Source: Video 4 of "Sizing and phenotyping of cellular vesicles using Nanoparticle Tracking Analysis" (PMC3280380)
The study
The authors test nanoparticle tracking analysis (NTA), in which particles suspended in liquid are filmed in a laser beam through a light microscope and sized from their Brownian motion, on vesicles shed by human cells. They also try to adapt it to identify vesicles with fluorescent labels.

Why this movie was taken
It is part of the test of fluorescence NTA. Vesicles were collected by perfusing the maternal side of human placentas, pelleted by ultracentrifugation and resuspended in PBS. They were incubated for 15 min with NDOG2, a mouse antibody to placental alkaline phosphatase, conjugated to quantum dots (Qdot 605), then diluted in PBS. A NanoSight NS500 excites with a 405 nm laser; a 430 nm long-pass filter is in place, so the grey-scale signal is meant to be quantum dot fluorescence, not scattered light. A companion movie shows a control IgG conjugate. Single panel, no cells in view. NTA recordings are typically made at 30 frames per second for about 60 s, but the timing of this file is not stated; no clock or scale bar.

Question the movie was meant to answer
With the fluorescence filter in place, are particles visible in the sample given the NDOG2 conjugate, and if so, how many and how do they move?

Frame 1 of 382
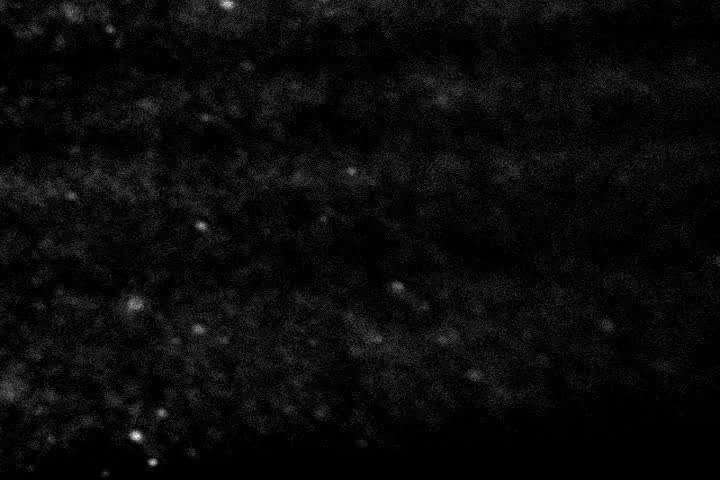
The syncytiotrophoblast, the fused cell layer of the placenta that is bathed in maternal blood, sheds membrane vesicles from its surface. These carry placental alkaline phosphatase, an enzyme held in the outer membrane by a lipid (GPI) anchor, so NDOG2 should bind it on intact vesicles and coat them with quantum dots. Perfusing the maternal side collects this shed material, although vesicles from residual blood cells or other tissue could come with it and should stay dark here. Suspended in PBS, vesicles have no motility of their own. Water molecules jostle them, and smaller particles diffuse faster, so their paths will report hydrodynamic size.

At the start, fluorescent particles are already present: roughly 15 to 20 distinct spots stand out, more of them toward one side of the beam, over a dim, mottled haze. This fits vesicles carrying NDOG2 conjugate, with the haze probably coming from out-of-focus particles and free conjugate. Spot brightness varies widely, which may reflect quantum dot number, depth or beam intensity, so it is not a measure of vesicle size. One frame cannot show motion, nor exclude conjugate aggregates or leaked scatter; specificity rests on the IgG control.

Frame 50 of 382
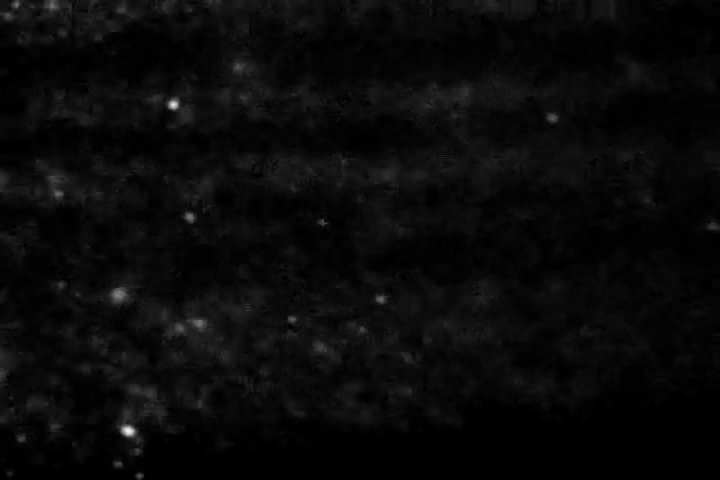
The labelled particles are being carried slowly by the surrounding fluid while water molecules jostle each one separately. Most spots that can be followed end up shifted the same way, toward the side where particles are more numerous, and one hazy particle leaves past that edge. This shared shift probably reflects residual flow or convection, which carries no size information. On top of it, steps differ in length and direction and sometimes reverse, as expected for Brownian motion, and it is this part that reports size.

Particles also diffuse in depth: one dim at the start has become among the brightest, another has faded out, and a new one has appeared, though quantum dot blinking could contribute. The number of distinct spots stays roughly the same, so no loss of label or clumping is evident. Many particles remain traceable over short paths. Single free conjugates would probably wander faster, so vesicles are more likely, but conjugate aggregates remain possible.

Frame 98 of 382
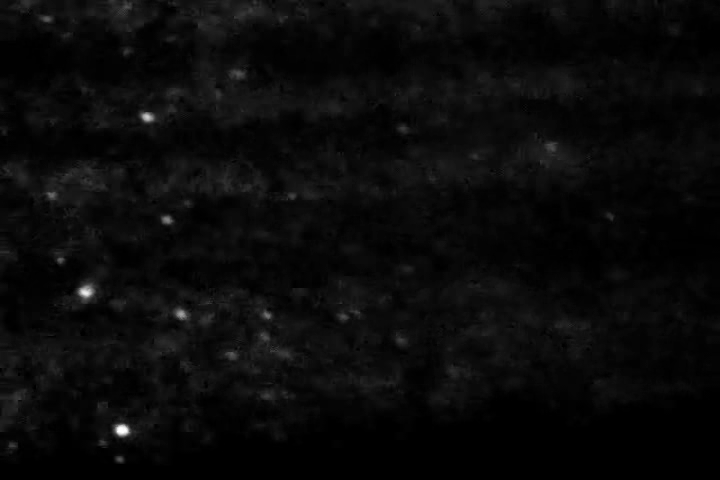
The fluid keeps carrying the labelled particles toward the more crowded side of the beam, but not all at the same pace. Five or six well-tracked particles advance fairly steadily that way. The brightest one, near the beam's lower margin, mostly wavers around one place, and one on the sparse side moves mainly across the drift, assuming it is the same particle when it reappears after fading. Uneven flow is not needed to explain this: over an interval this long, the particles' own random wandering amounts to about half of the average drift, enough for some to race ahead and others to stall. Variation of flow with depth or near a chamber surface could still add to it. Sizing would need the shared drift removed, leaving the small, irregular Brownian steps.

One diffuse particle tightens into a compact, bright spot, probably by moving into focus, since newly bound label would not sharpen it. Others fade or reappear, through depth changes or blinking. Roughly 15 to 20 spots remain distinct, and neither fusion nor clumping is evident. Persistent tracks fit vesicles bearing multiple quantum dots, but conjugate aggregates could behave alike.

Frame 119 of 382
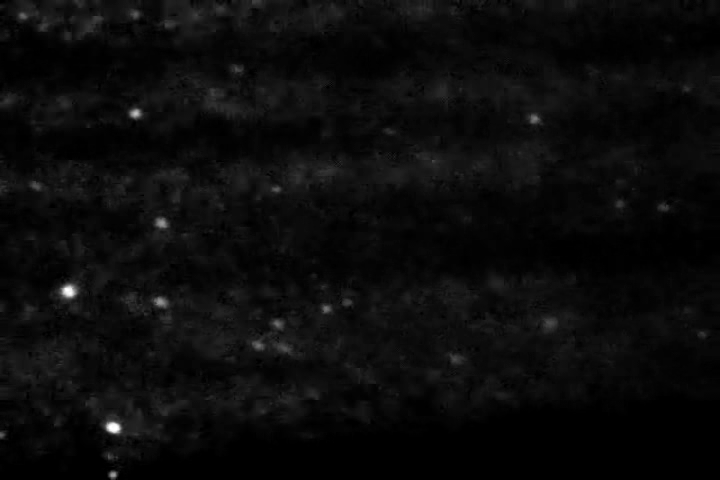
Residual flow still carries the labelled vesicles (or conjugate aggregates) toward the crowded side, and most also shift toward the beam's upper margin, so the flow probably has a part across the beam. At this timescale diffusion rivals it for individual particles. The second-brightest particle and several dimmer ones advance together, and a close pair travels without merging. Yet one particle on the sparse side ends up displaced against the drift, and another near the upper edge makes almost no headway. Random thermal displacement probably explains such exceptions, although local flow could contribute, and one short track cannot assign a size.

The fluid is also renewing the observed population. On the sparse side, at least three particles become distinct, probably entering from upstream or diffusing into focus, while a hazy one there sharpens and brightens as it moves mostly across the drift. A small particle on the crowded side fades away. The brightest particle shifts slightly down-drift, then wavers, with separate dim particles nearby; their proximity does not show binding. Overall, arrivals appear to offset losses, so the count samples a changing set of particles.

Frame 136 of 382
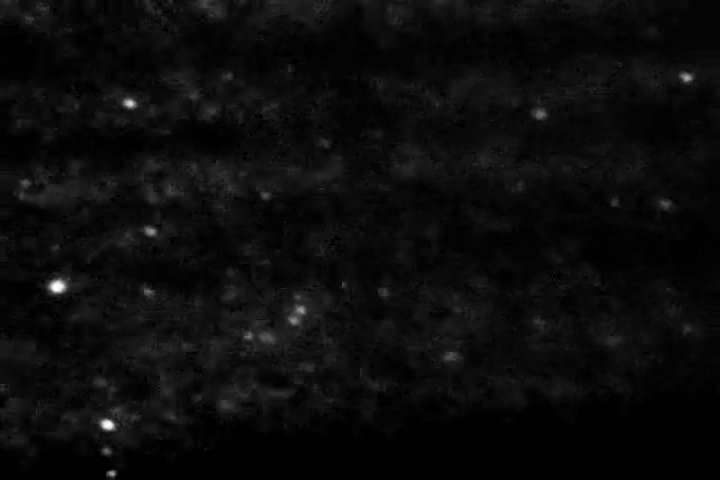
Thermal motion reshuffles the labelled particles relative to one another while the slow drift continues, still with a slight shared shift toward the beam's upper margin. The clearest case is in the cluster on the crowded side: one particle travels with the drift while its neighbour shifts slightly against it, so the two end up almost touching but still distinct. They may simply line up at different depths, so this is a close approach, not evidence of fusion, aggregation or antibody cross-linking.

The second-brightest particle keeps moving down-drift. One on the sparse side inches upstream, and its neighbour barely moves. Two particles just above and below one another on the crowded side move toward each other across the drift as both travel along it, which uniform flow cannot explain; diffusion probably can.

Brightness also changes on individual particles: one near the sparse edge sharpens and brightens while two lower ones fade. Gradual changes fit movement through focus better than abrupt quantum dot blinking, though neither proves that the carriers are vesicles.

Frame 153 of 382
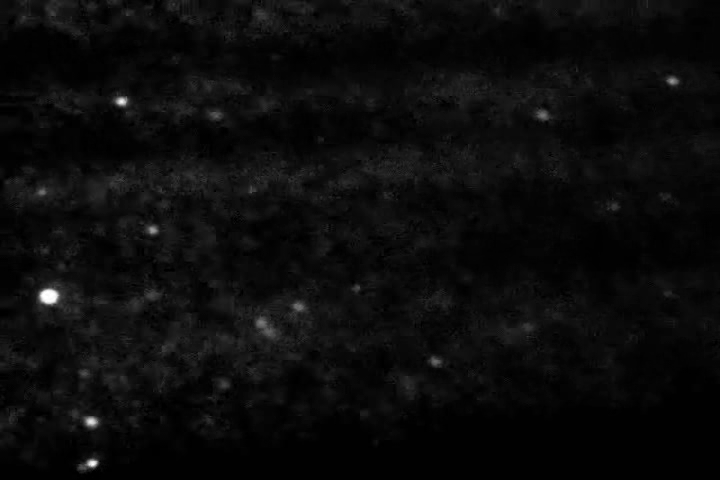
Thermal motion brings the labelled particles into close encounters, but drift and depth continue to alter what is detected. Near the beam's lower margin, two small particles, first one above the other, swing side by side as the lower one brightens, then travel down-drift close together. They remain resolvable, so this could be chance proximity or a loose association; shared flow alone could carry both the same way. In the central cluster, one close pair becomes a single spot while two neighbours blur together and then partly separate. Overlap or fading can explain the single spot without vesicle fusion.

The particle that was second-brightest is now the brightest, stepping across the drift as well as along it. Its larger spot most likely reflects focus and detector saturation rather than vesicle growth. Meanwhile, several faint particles fade and one emerges near the upper edge, leaving somewhat fewer distinct spots. Two others hold nearly still while neighbours drift, again showing mixed transport rather than uniform flow.

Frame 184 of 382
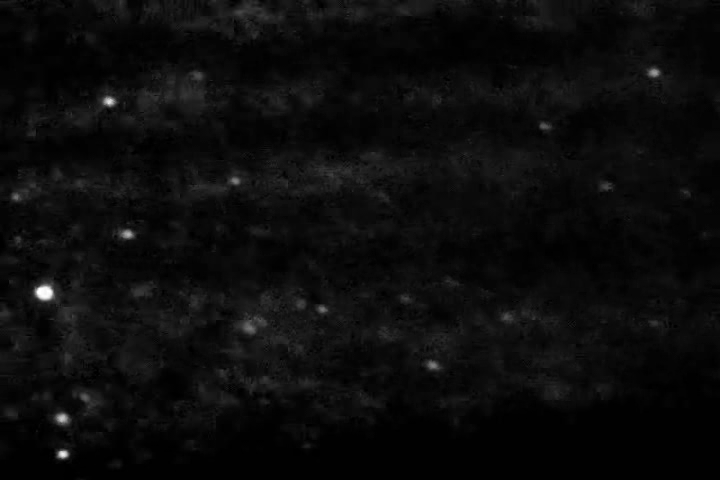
Residual flow still dominates the net travel of the labelled particles, but diffusion makes each advance uneven. The upper of the two bright particles near the beam's lower margin moves down-drift early, then almost stalls. The brightest one creeps down-drift, then steps back, reversing as thermal motion can. A small particle beyond the central cluster travels among the farthest, obliquely, while a nearby brighter one barely shifts. A smaller hydrodynamic size could contribute, but so could chance or local flow.

Within the cluster, a faster particle catches up with a slower neighbour until their images nearly overlap; this does not establish fusion or antibody cross-linking. At the lower margin, the dim companion changes sides, then is no longer distinct, leaving the loose association suggested earlier unproven. One particle above the beam's middle brightens gradually, and another near the lower pair sharpens then blurs, fitting passage through focus. Arrivals and losses still roughly balance.

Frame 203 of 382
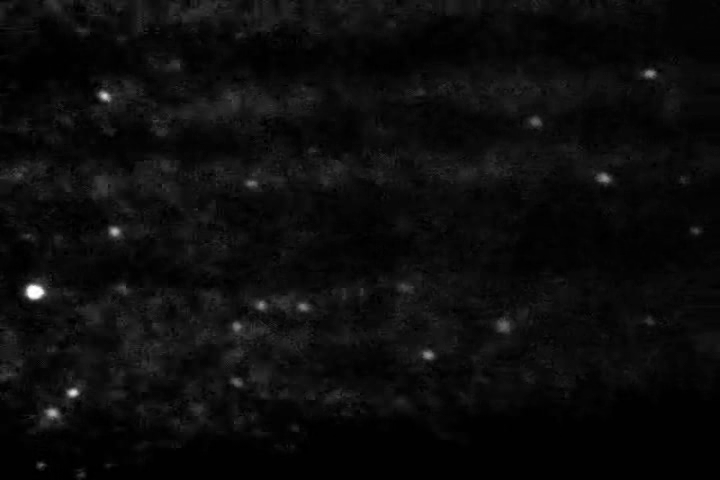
Thermal motion separates particles that had looked joined. In the central cluster, the blurred pair resolves into two distinct spots, one slipping away across the drift. This argues that those two were overlapping images or only loosely associated, not fused vesicles or a stable antibody-linked pair.

Residual flow still carries most labelled particles down-drift, including the brightest, but one particle above the beam's middle gradually ends up clearly upstream. Two beyond the cluster move in opposite directions across the drift, as independent Brownian motion predicts, though local flow could contribute.

The lower of the two bright particles at the beam margin drifts down-drift and outward, dimming strongly late in the interval. It is probably leaving the laser or focus; its fading need not mean loss of quantum dots. Nearby, a hazy particle sharpens and brightens, probably entering focus. Another enters further from the sparse edge, and a faint one appears below the cluster, so detection keeps turning over without evident aggregation.

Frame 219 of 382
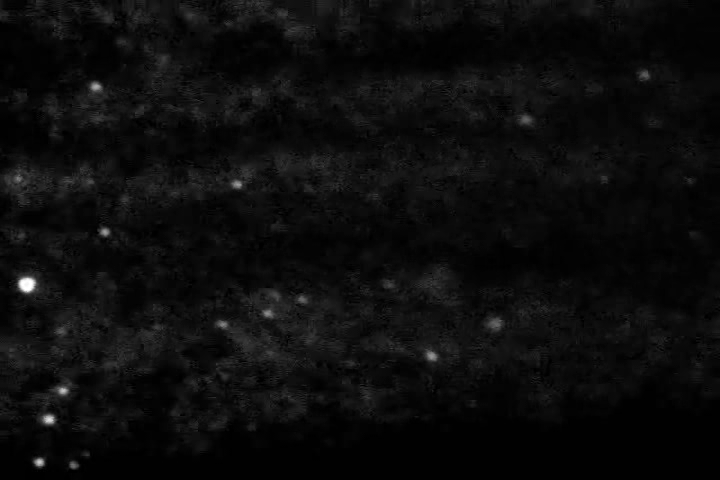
Labelled particles keep drifting down-drift, but label visibility now changes in two ways. On the sparse side, a well-defined particle holds almost still, then loses about two thirds of its brightness within about four frames and stays faint. Such a fast, lasting drop with little lateral movement could come from a few quantum dots switching to a dark state, but it does not need to: polystyrene beads filmed in the same study, which carry no quantum dots, drop just as fast when they step out of focus. Particle loss need not be involved. At the beam's lower margin, by contrast, a faint particle brightens gradually. If it is the one that dimmed earlier, it has come back into the light rather than left, which would correct the earlier note.

Diffusion also keeps reshuffling the central cluster: the leading member travels down-drift, one moves across and slightly upstream, and another goes mainly across the drift. A faint particle appears between those last two, while one below brightens briefly, then vanishes. Nothing visibly merges, so clumping remains unsupported.

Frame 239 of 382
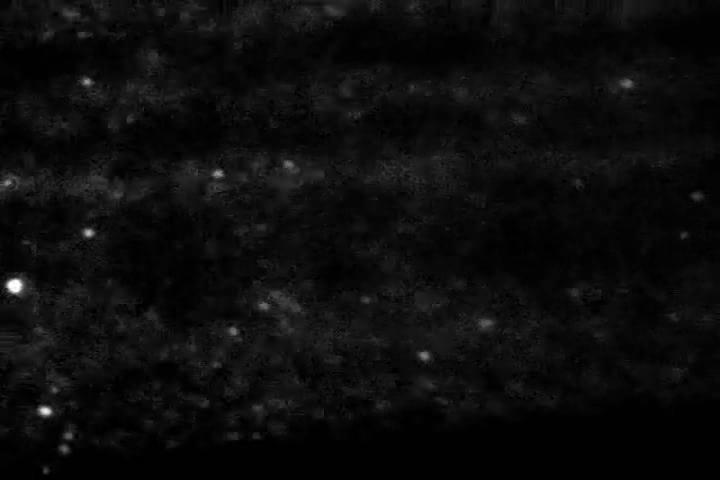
Residual flow still moves most labelled particles down-drift, but individual diffusion gives them very unequal displacements. The brightest advances in small steps, speeding up late, toward the edge of the observed volume. Two dim particles, one on the sparse side and one just upstream of the central cluster, travel farther, the latter obliquely, while two brighter ones near the latter cover much less ground. Smaller hydrodynamic size could explain the longer paths, but so could chance or depth-dependent flow; dimness alone does not mean small.

The cluster keeps loosening. Its leading member slips slightly upstream, the middle one moves mainly across the drift, and the third fades early. Another appears below them, persists for several frames, then fades, while a hazy particle above the cluster sharpens late, probably entering focus. Near the lower margin, one bright particle dims early and stays faint as its neighbour brightens with little displacement. Such opposite changes in nearby particles suggest independent depth movement or quantum dot blinking, rather than general bleaching or label loss. No clumping is evident.

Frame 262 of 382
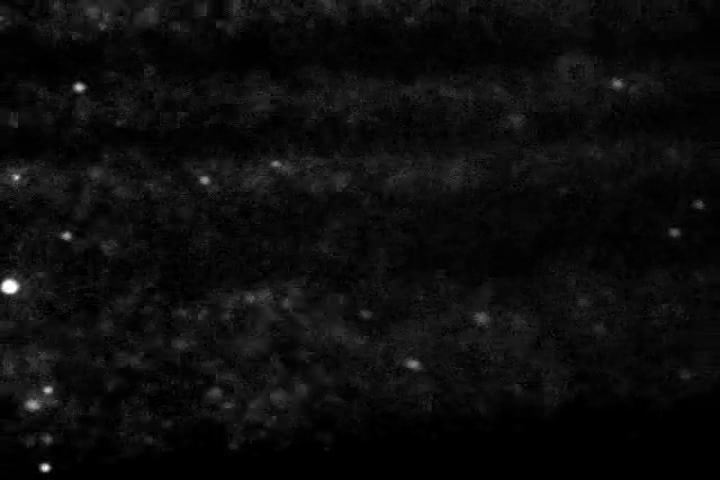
Thermal motion brings two labelled particles together and then separates them again. Near the beam's lower margin, a faint particle brightens and closes on its brighter neighbour until the two almost touch. By the end they have moved apart, and the formerly brighter one has dimmed and blurred. This argues against fusion or durable antibody cross-linking, and the unequal brightness changes suggest they were moving separately through focus.

Residual flow still carries several particles down-drift, most clearly one above the brightest, which itself nearly stalls close to the edge. One at that same edge steps slightly upstream and sharpens late, while the dim particle upstream of the central cluster, which had travelled far before, now moves mainly across the drift. Its reduced advance weakens small size as an explanation for the earlier long path.

The cluster's two remaining clear members fade, one quite abruptly after staying visible, perhaps by quantum dot blinking or defocus. Meanwhile, particles at the lower margin and sparse side brighten, so general bleaching is unlikely.

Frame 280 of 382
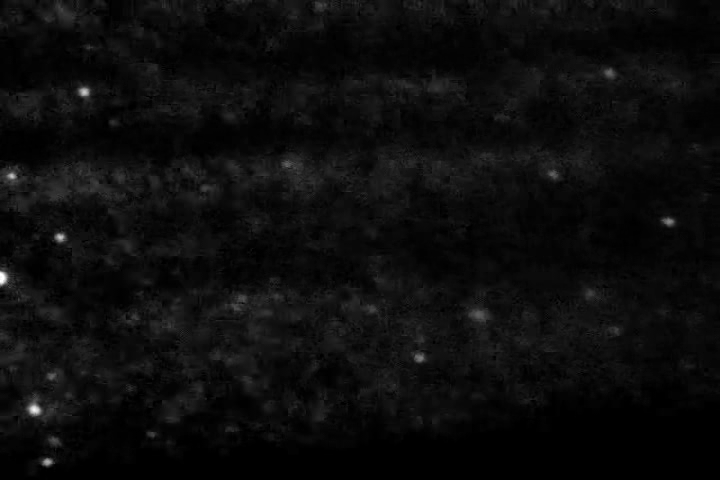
Over this short interval, the residual flow itself almost stops along the beam. Averaged over the tracked particles, hardly any net down-drift motion is left; independent thermal steps cannot cancel a shared drift, so the fluid has probably slowed. What remains is mainly Brownian wandering, with a slight shared shift toward the beam's upper margin. The brightest labelled particle slides down-drift until the edge of the observed region cuts it off, and its neighbour just above also moves that way, but at least three others end slightly upstream. As the brightest leaves, its track is truncated; its partial image does not mean lost label.

The close pair near the beam's lower margin keeps separating. Its blurred member sharpens and brightens within about three frames, then holds nearly still, while the other moves across the drift and gradually fades. This further weakens stable antibody cross-linking, and points to defocus rather than label loss for the earlier blur.

Where the cluster had faded, two faint particles become visible and close on each other without clearly merging. A faint particle also emerges on the sparse side, as another near that edge fades. One above the former cluster stays visible, then dims sharply late in the interval, perhaps by defocus or quantum dot blinking.

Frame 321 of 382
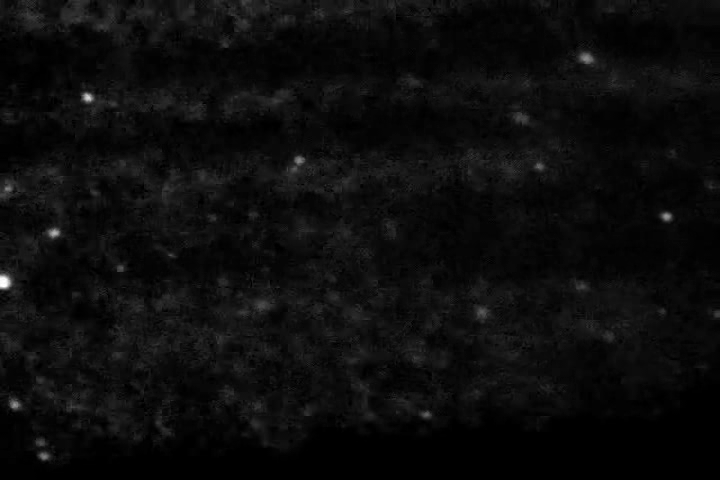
The residual flow stays weak, so thermal motion now governs where most labelled particles go. Over this long interval their average net advance is close to zero, far less than over similar spans earlier, and about as many move upstream as down in its second half. The brightest, which the last note described as leaving, instead hovers at the edge and finishes slightly upstream. Two others on the crowded side and one on the sparse side barely advance, while a particle near the upper sparse edge moves obliquely down-drift and brightens. Its neighbour nearer the beam's middle goes down-drift, then steps partway back, a reversal that steady flow would not produce but diffusion would.

Movement in depth probably explains much of the turnover. A hazy particle in the middle sharpens while shifting upstream, whereas one lower down fades gradually almost in place as another becomes visible beneath it. Near the lower margin, a faint particle above a bright neighbour brightens, then disappears without a lasting gain in the neighbour's brightness, giving no sign of fusion. A dim, short-lived pair on the crowded side also separates, so durable antibody cross-linking remains unsupported. Persistent, slowly wandering carriers fit multiply labelled vesicles, although conjugate aggregates remain possible.

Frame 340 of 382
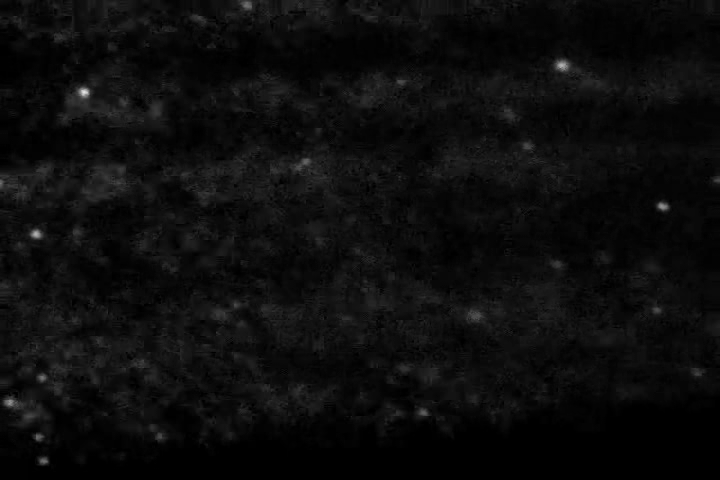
Residual flow and thermal motion finally carry the brightest labelled particle out of the observed region: after hovering at the edge, it is cut off and gone within about six frames. It leaves while still bright, so this is an exit, not bleaching or label loss, and its track ends for a reason unrelated to size. Drift has regained some influence, most clearly on the bright particle near the upper sparse edge and on one just above where the brightest left. Another on the sparse side moves obliquely and one mainly across the drift, while the particle near the beam's middle edges slightly upstream and blurs, so diffusion still matters.

At the lower margin, the two closely spaced particles move apart as the lower one dims and recovers, again arguing against stable antibody cross-linking. A new particle appears just above them and persists, and others emerge near the upper edge and on the sparse side, probably by moving into focus or arriving from upstream. These arrivals keep the population replenished, with no clumping evident.

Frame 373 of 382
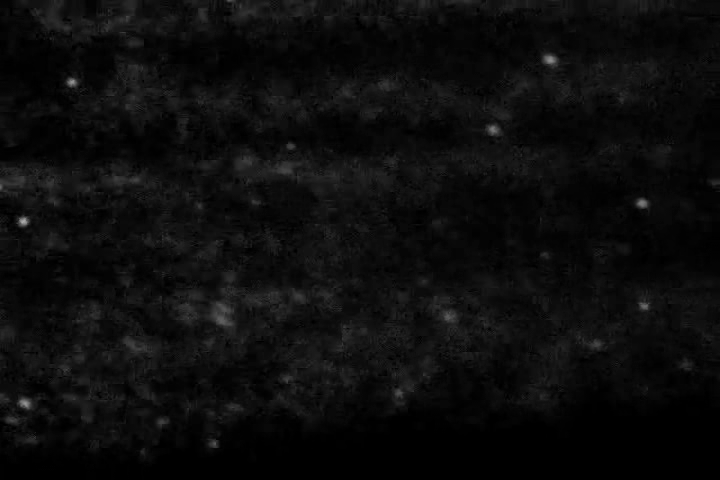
Residual flow regains control of transport: most of the labelled particles that can be followed, on both sides of the beam, end up down-drift, and most also shift toward its upper margin. Such agreement between well-separated particles points to bulk flow, which has picked up again after its lull. Thermal motion still shows in what differs. One particle on the sparse side advances quickly, then slows as it sharpens and brightens, probably coming into focus. Another appears well below it and wanders across the drift, opposite to the shared shift and slightly upstream.

Near the lower margin, the brightest particle moves slowly upstream, perhaps by chance or local flow. One of the two separating particles approaches it, then disappears without lastingly brightening it, so fusion is unsupported; the other fades later. A small particle appears farther along that margin and a blurred patch brightens above it, probably out-of-focus particles, while several bright tracks persist without general bleaching.

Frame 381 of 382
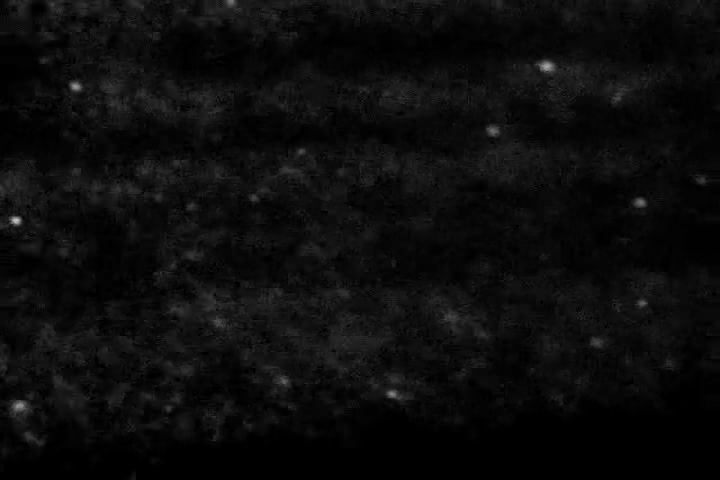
Diffusion sets the labelled particles moving unequally again, and the shared shift toward the beam's upper margin does not persist. Several particles near that margin now move away from it, while others lower down stay level or edge toward it. Along the beam most shift one way, but two bright particles barely move and a dim one near the middle travels steadily the opposite way, probably by thermal motion or local flow.

Flow and depth movement keep exchanging the population: one particle enters from an edge and brightens, another dims as it travels. At the lower margin, one dims, then brightens sharply near the end, fitting refocusing or quantum dot blinking, while a small one disappears and the blurred patch weakens.

About ten clear particles, plus several faint ones, remain without evident clumping. Trackable fluorescence therefore lasts throughout, consistent with NDOG2-labelled placental vesicles, but conjugate aggregates remain possible and specificity depends on the IgG control.

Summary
Syncytiotrophoblast sheds membrane vesicles bearing placental alkaline phosphatase, so NDOG2 conjugate should make them fluoresce. In PBS they move only passively: Brownian motion reports hydrodynamic size, while bulk flow does not.

Fluorescent particles are present from frame 1 and persist through frame 381. Net drift runs toward the initially more crowded side, but individuals stall, reverse or cross it. Three particles can be followed throughout, drifting about 16 to 26% of the field width without losing brightness. From frames 136 to 219 a central cluster rearranges; a blurred pair separates by 203, and the cluster's remaining clear members fade by 262. The brightest particle is cut by the edge by 280, hovers there at 321 and exits by 340, still bright. The flow itself nearly stops from about 262 to 321, leaving mainly Brownian motion, then resumes by 340–373. Focus changes, arrivals and exits renew the population, without evident lasting clumping or general bleaching. Real times are uncertain: an assumed 30 frames per second would make the movie about 13 s, and about a third of the frames repeat the one before.

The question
Yes, particles are visible with the filter in place. About 15 to 20 spots are distinct in frames 1 and 98, and about ten clear ones plus several faint ones in frame 381. These are spots in view, not a concentration or a total of different particles, and illumination fades toward the sparse side. They wander irregularly on a shared drift (frames 136, 219, 280, 381). Their random spread, measured as variance, grows in proportion to elapsed time, as Brownian motion requires; it exceeds the drift over a few frames, and the two are comparable over about 30.

The movie answers visibility and movement clearly, number only approximately. Without scale, timing or drift correction it gives no size. It cannot show that the carriers are placental vesicles rather than conjugate aggregates, nor exclude leaked scatter; the IgG control is needed for specificity. In later work with the same antibody and label, particles below 100 nm were excluded as unbound or aggregated quantum dots, and free label raised the background [PMC4641874].

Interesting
The bright, trackable particles spread about five times less per frame than the 100 nm beads in a companion movie. If magnification and playback speed match, which is not stated, they would be several hundred nanometres across: too large for single conjugates, and within the range of perfused placental vesicles (50–800 nm [PMC4641874]). Confidence is low, and tracking favours bright, slow particles. Beads of known size filmed under identical settings would test it.

Some particles dim quickly with little lateral movement, notably one just before frame 219. A few blinking quantum dots could explain this, but beads without quantum dots show such drops even more often, roughly in step with their faster diffusion. Movement out of focus is therefore enough, and confidence in blinking is low. Immobilised vesicles filmed at fixed focus, compared with a non-blinking dye conjugate, would separate the two.

Close neighbours separate again (frames 203, 262, 340), suggesting that contact rarely produces stable antibody bridges. Confidence is moderate that those pairs were not durably joined, but low for the whole sample: apparent contacts may lie at different depths, and clumps could predate filming. Comparing Fab with whole-antibody conjugates at several concentrations, with cryo-electron microscopy, would test this.

